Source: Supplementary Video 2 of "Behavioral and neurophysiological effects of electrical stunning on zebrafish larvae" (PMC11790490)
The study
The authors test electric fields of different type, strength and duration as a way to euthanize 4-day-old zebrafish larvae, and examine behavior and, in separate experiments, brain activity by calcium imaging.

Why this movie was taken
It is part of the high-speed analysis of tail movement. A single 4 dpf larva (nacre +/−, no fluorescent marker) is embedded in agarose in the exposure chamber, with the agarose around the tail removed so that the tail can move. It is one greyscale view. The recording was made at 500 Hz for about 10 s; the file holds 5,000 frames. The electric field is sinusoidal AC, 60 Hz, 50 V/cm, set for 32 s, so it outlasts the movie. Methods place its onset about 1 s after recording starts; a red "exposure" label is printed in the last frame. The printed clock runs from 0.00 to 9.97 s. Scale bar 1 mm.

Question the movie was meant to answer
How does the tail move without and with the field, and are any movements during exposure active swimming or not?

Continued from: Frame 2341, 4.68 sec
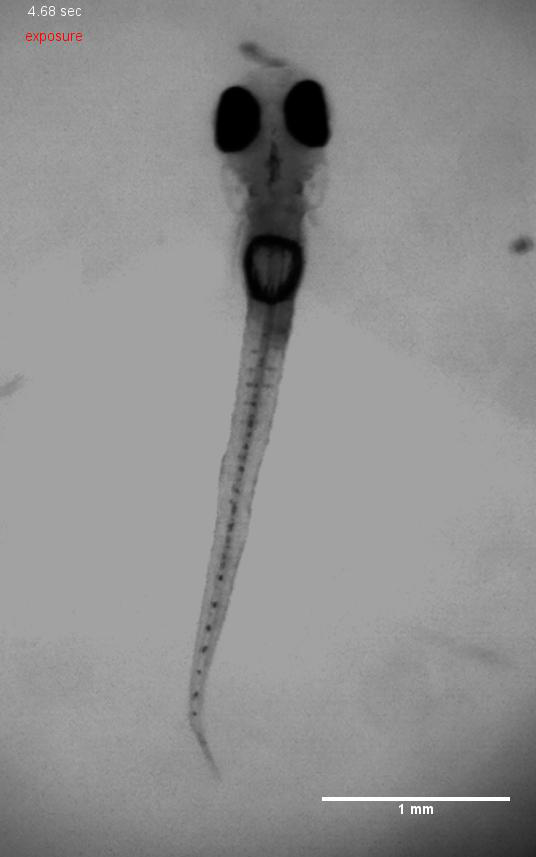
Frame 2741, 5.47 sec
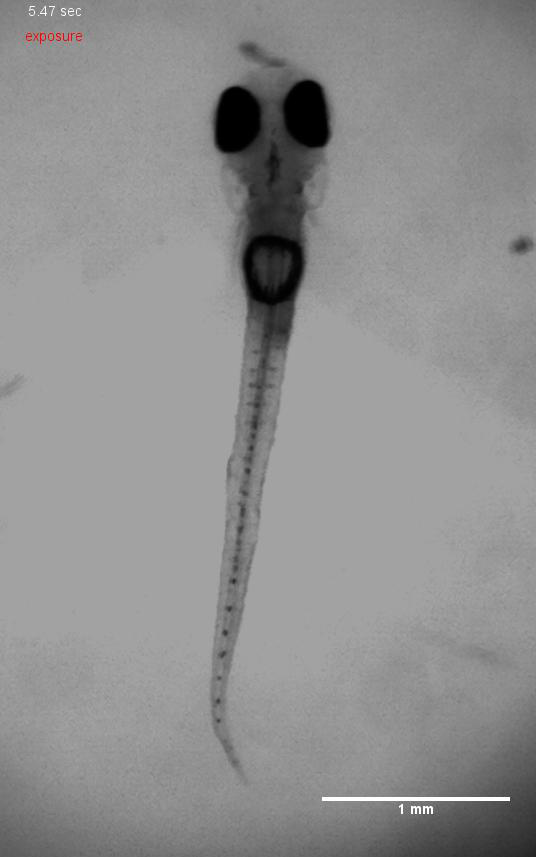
The larva's axial muscle is probably still losing force on the first side, but the tail's return has slowed sharply. The line from swim bladder to tip moves only from about 6° to 3° off the body axis in 0.8 s, less than a third of the previous rate. The mid-tail drifts about 0.07 mm toward the midline in small steps without reversing. A tail this small, simply let go in water, should recoil within milliseconds, so the slow return more likely tracks gradually declining muscle tension, although slow yielding of strained tissue could contribute.

Bilateral tension may also be falling slightly: the flank bulge flattens, though melanophore spacing grows by less than 1%, near the measurement limit.

The terminal muscle keeps the tip bent toward the second side by just over 30°, no longer sharpening and perhaps slightly relaxed. The posture is not quite steady: the tip still trembles by about 0.01 mm at the rhythm expected from the 60 Hz field. A passive tug of the field on the tail could also do this, but under a constant field it should not have shrunk so much, so fading muscle twitches are likelier. No alternating or travelling bends suggest active swimming.

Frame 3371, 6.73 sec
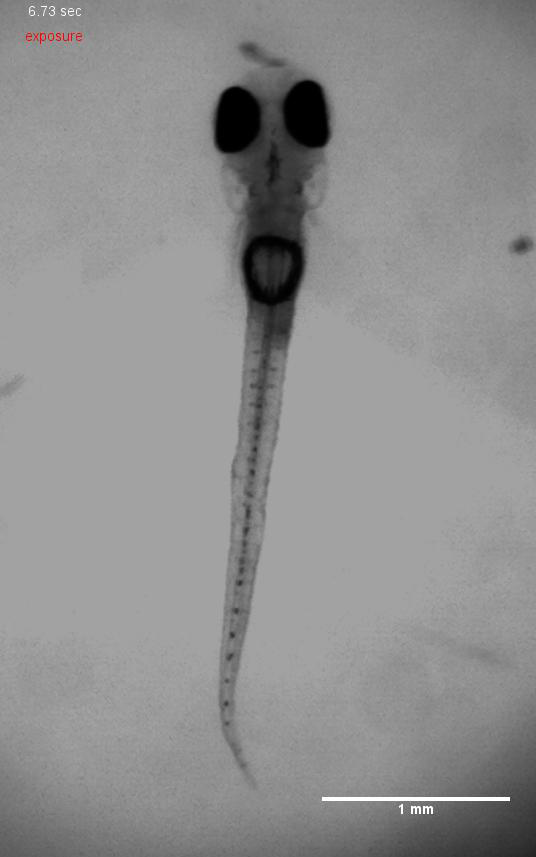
The larva's axial muscle has nearly stopped changing its output, so the tail is settling into a fixed posture under the field. The line from swim bladder to tip moves only from about 3° to 2° off the body axis in 1.26 s. The mid-tail and caudal tail creep about 0.03–0.05 mm toward the midline, mostly before 6.3 s. This decelerating creep fits the last decline of one-sided tension or slow yielding of strained tissue.

Melanophore spacing does not measurably change, and the mid-tail flank bulge persists, so some segments probably remain contracted or deformed. The terminal muscle or stiffened tissue keeps the tip bent just over 30° toward the second side. The tip still trembles in the rhythm expected from the field, but by only about 0.005 mm, roughly half as much as before, so some tissue there still follows the current weakly.

No active swimming is evident. That does not show that the brain is silent, because exhausted or blocked muscle could also hide motor commands.

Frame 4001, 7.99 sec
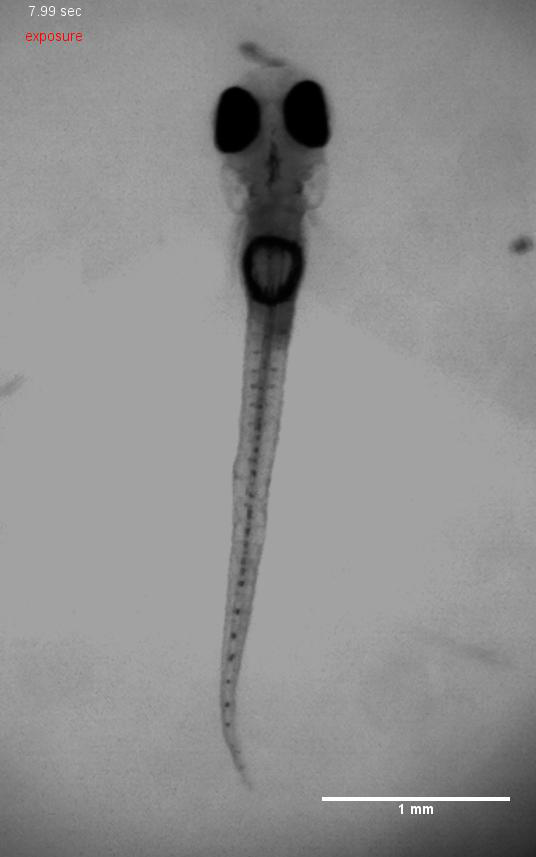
The larva's caudal muscle is probably giving up some of its last one-sided tension, with the rest of the tail almost stationary. The tip's bend toward the second side eases by about 5°, moving the tip roughly 0.02–0.03 mm back in small steps over 1.26 s. The mid-tail and the tail just ahead of the tip creep only about 0.01 mm the other way, toward the midline, so both opposing curves are slowly straightening. This makes a rigidly fixed hook less likely and fits fading force in the terminal muscle, or slow yielding of strained tissue.

Melanophore spacing is unchanged and the mid-tail flank bulge persists, so the remaining local deformation is not clearing along with the hook. It could be sustained contracture or damaged muscle; these images cannot separate them. A tremor in the rhythm expected from the field survives at the tip, now only about 0.002 mm, and is not detectable in the mid-tail. The larva shows no swim-like alternation, but failing muscle could still mask motor commands.

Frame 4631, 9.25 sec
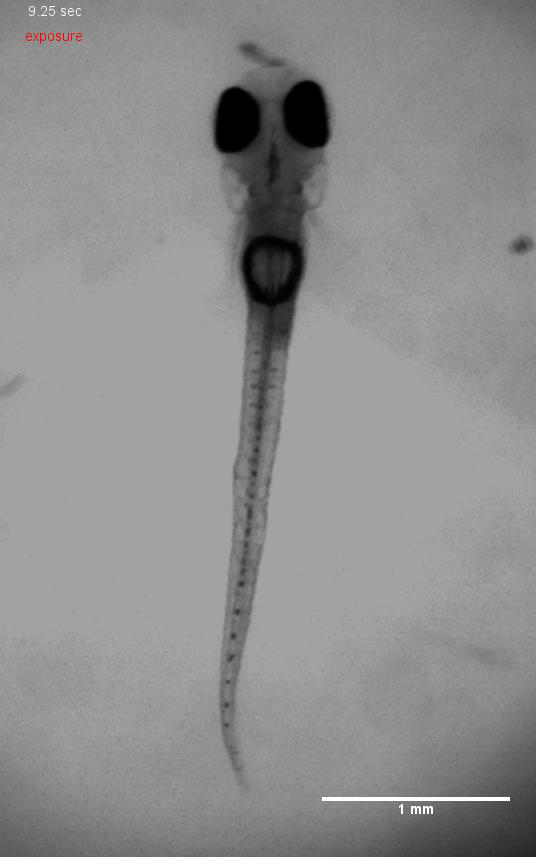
The larva's axial muscle shows almost no further change in output under the field; only the terminal hook is still relaxing. The tip's bend toward the second side eases by roughly another 3–4°, carrying the tip about 0.02 mm back in tiny steps over 1.26 s, somewhat slower than before. The tail ahead of the hook no longer creeps measurably toward the midline, so the straightening of both opposing curves has become mainly a tip effect. This fits the last loss of force in the terminal muscle, or viscoelastic yielding of tissue bent for several seconds.

Melanophore spacing and the mid-tail flank bulge are unchanged, leaving contracture and tissue damage equally possible there. The tip's field-rhythm tremor persists at about 0.002 mm, no longer clearly shrinking, so it may now be partly a passive tug of the field. The larva makes no swim-like bend at any moment sampled. Such quiet is not evidence of unconsciousness: muscle that has nearly stopped responding, or is held contracted, could hide continuing brain or spinal activity.

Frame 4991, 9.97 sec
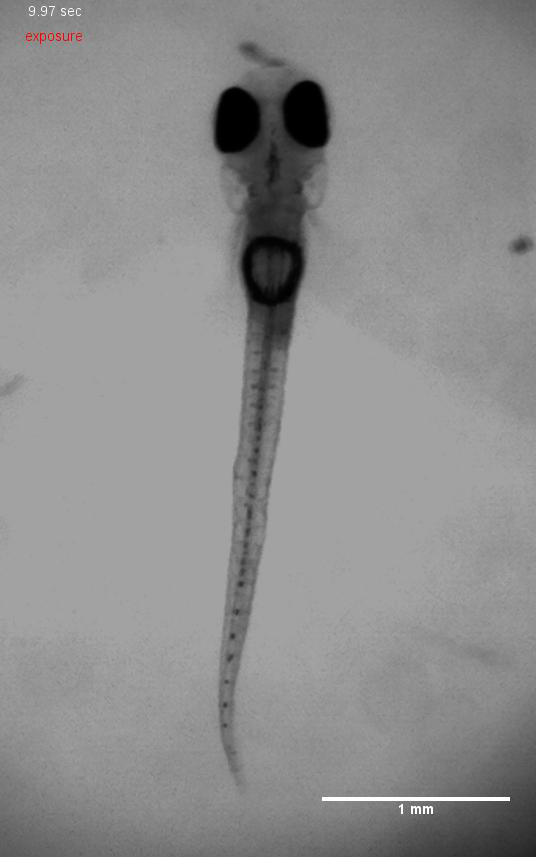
The larva's terminal muscle, or tissue strained by it, is still slowly relaxing while the field stays on. Over 0.72 s the tip moves only about 0.01–0.02 mm back from the second side, and the hook opens by perhaps another 1–2°. The tail ahead of it, the mid-tail and its flank bulge do not measurably change, leaving contracture or damage there unresolved. A tremor of about 0.002 mm in the field's rhythm is still present at the tip.

Across the movie, the alternating tail bends before the field look like active swimming: about 21 beats per second, running head to tail. Those during exposure fit direct muscle or motor axon excitation better: abrupt asymmetric contraction, sustained shortening, then fading force, with a caudal rhythm that matches the 60 Hz field and shrinks more than tenfold. The first 50 ms remain ambiguous. The final stillness cannot separate exhausted or blocked muscle from a silent nervous system, and recovery lies beyond this recording.

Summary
In a zebrafish larva, brainstem commands drive spinal circuits that alternate left and right motor neurons, so the muscle blocks bend the tail from side to side. This larva rested until about 0.50 s, then swam for roughly 0.65 s with bends that ran head to tail at about 21 per second, and lay nearly straight again by 1.2 s. At 1.28 s, the first labelled exposure frame, its axial muscle responded within one 18 ms image interval. By 1.30 s the tail was bent almost 35° to one side, and by 1.33 s it formed an S. The tail then shortened until about 1.9 s, by about 15% in its front part and apparently more caudally, where curling out of focus adds to it; its flanks creased, as expected if muscle on both sides contracts. As length returned, the tail swung farther to the first side until about 3.4 s, then slowly back toward the midline, nearly stopping after about 6 s. On top of this the caudal tail alternated at an apparent 4.4 per second, as a 60 Hz movement would look at this image rate, fading from about 0.11 mm to 0.002 mm. At 9.97 s a shallow trunk bend, a flank bulge and a relaxing terminal hook remained. Force had probably faded, but why is unresolved.

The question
The movie answers much of this. Without the field, the tail rests and then makes a bout of head-to-tail alternating bends, very probably active swimming (0.00–1.26 s). With the field, it deflects abruptly, shortens and holds a bend (1.28–2.11 s), then relaxes over seconds (2.11–9.97 s). The held S-shape, the shortening and a caudal rhythm matching the field favour direct excitation of motor axons or muscle, or to a smaller extent a passive tug by the field, over swimming. The evidence is indirect: images 18 ms apart cannot resolve single 60 Hz cycles, and a true slow rhythm is not formally excluded. The first 50 ms could include a startle response. Directly stimulated muscle moved the tail only about 0.17 mm in mutants lacking acetylcholine receptors, under a different stimulus, against over 1 mm when nerves took part (PMC4121177); here it moved about 1.2 mm. In the study's separate calcium movie, most tectal neurons in view light up soon after the field comes on, so the brain is excited too. Late stillness does not show that motor commands have stopped.

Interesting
First, tissue just behind the swim bladder looks darker on the second side, opposite the trunk bend, by 1.71 s and still at 9.97 s. Contractured or injured muscle might scatter more light, but trunk roll or displaced gut could look the same. I am moderately sure of the darkening and unsure of its cause. Birefringence imaging or Evans blue uptake could test for damage.

Second, the swim bladder narrows by nearly a tenth in the first labelled frame and by about 13% near 2 s, then regains its width by about 5.5 s as the tail lengthens. Contracting trunk muscle may squeeze it, making it a rough gauge of tension. I am confident of the shape change, less of the cause; side-view imaging and a muscle-specific myosin blocker could test it.

Third, the field-rhythm movement faded in the mid-tail before the tip, where a trace remained at the end, and bilateral shortening faded before the terminal hook. Regions may differ in excitation, fatigue or tissue yielding, and the last trace may be passive. The sequence is clear, the mechanism is not. Recording every 500 Hz frame would settle the true rate, and muscle calcium imaging, with and without neuromuscular blockade, could separate nerve-driven from direct muscle activation.

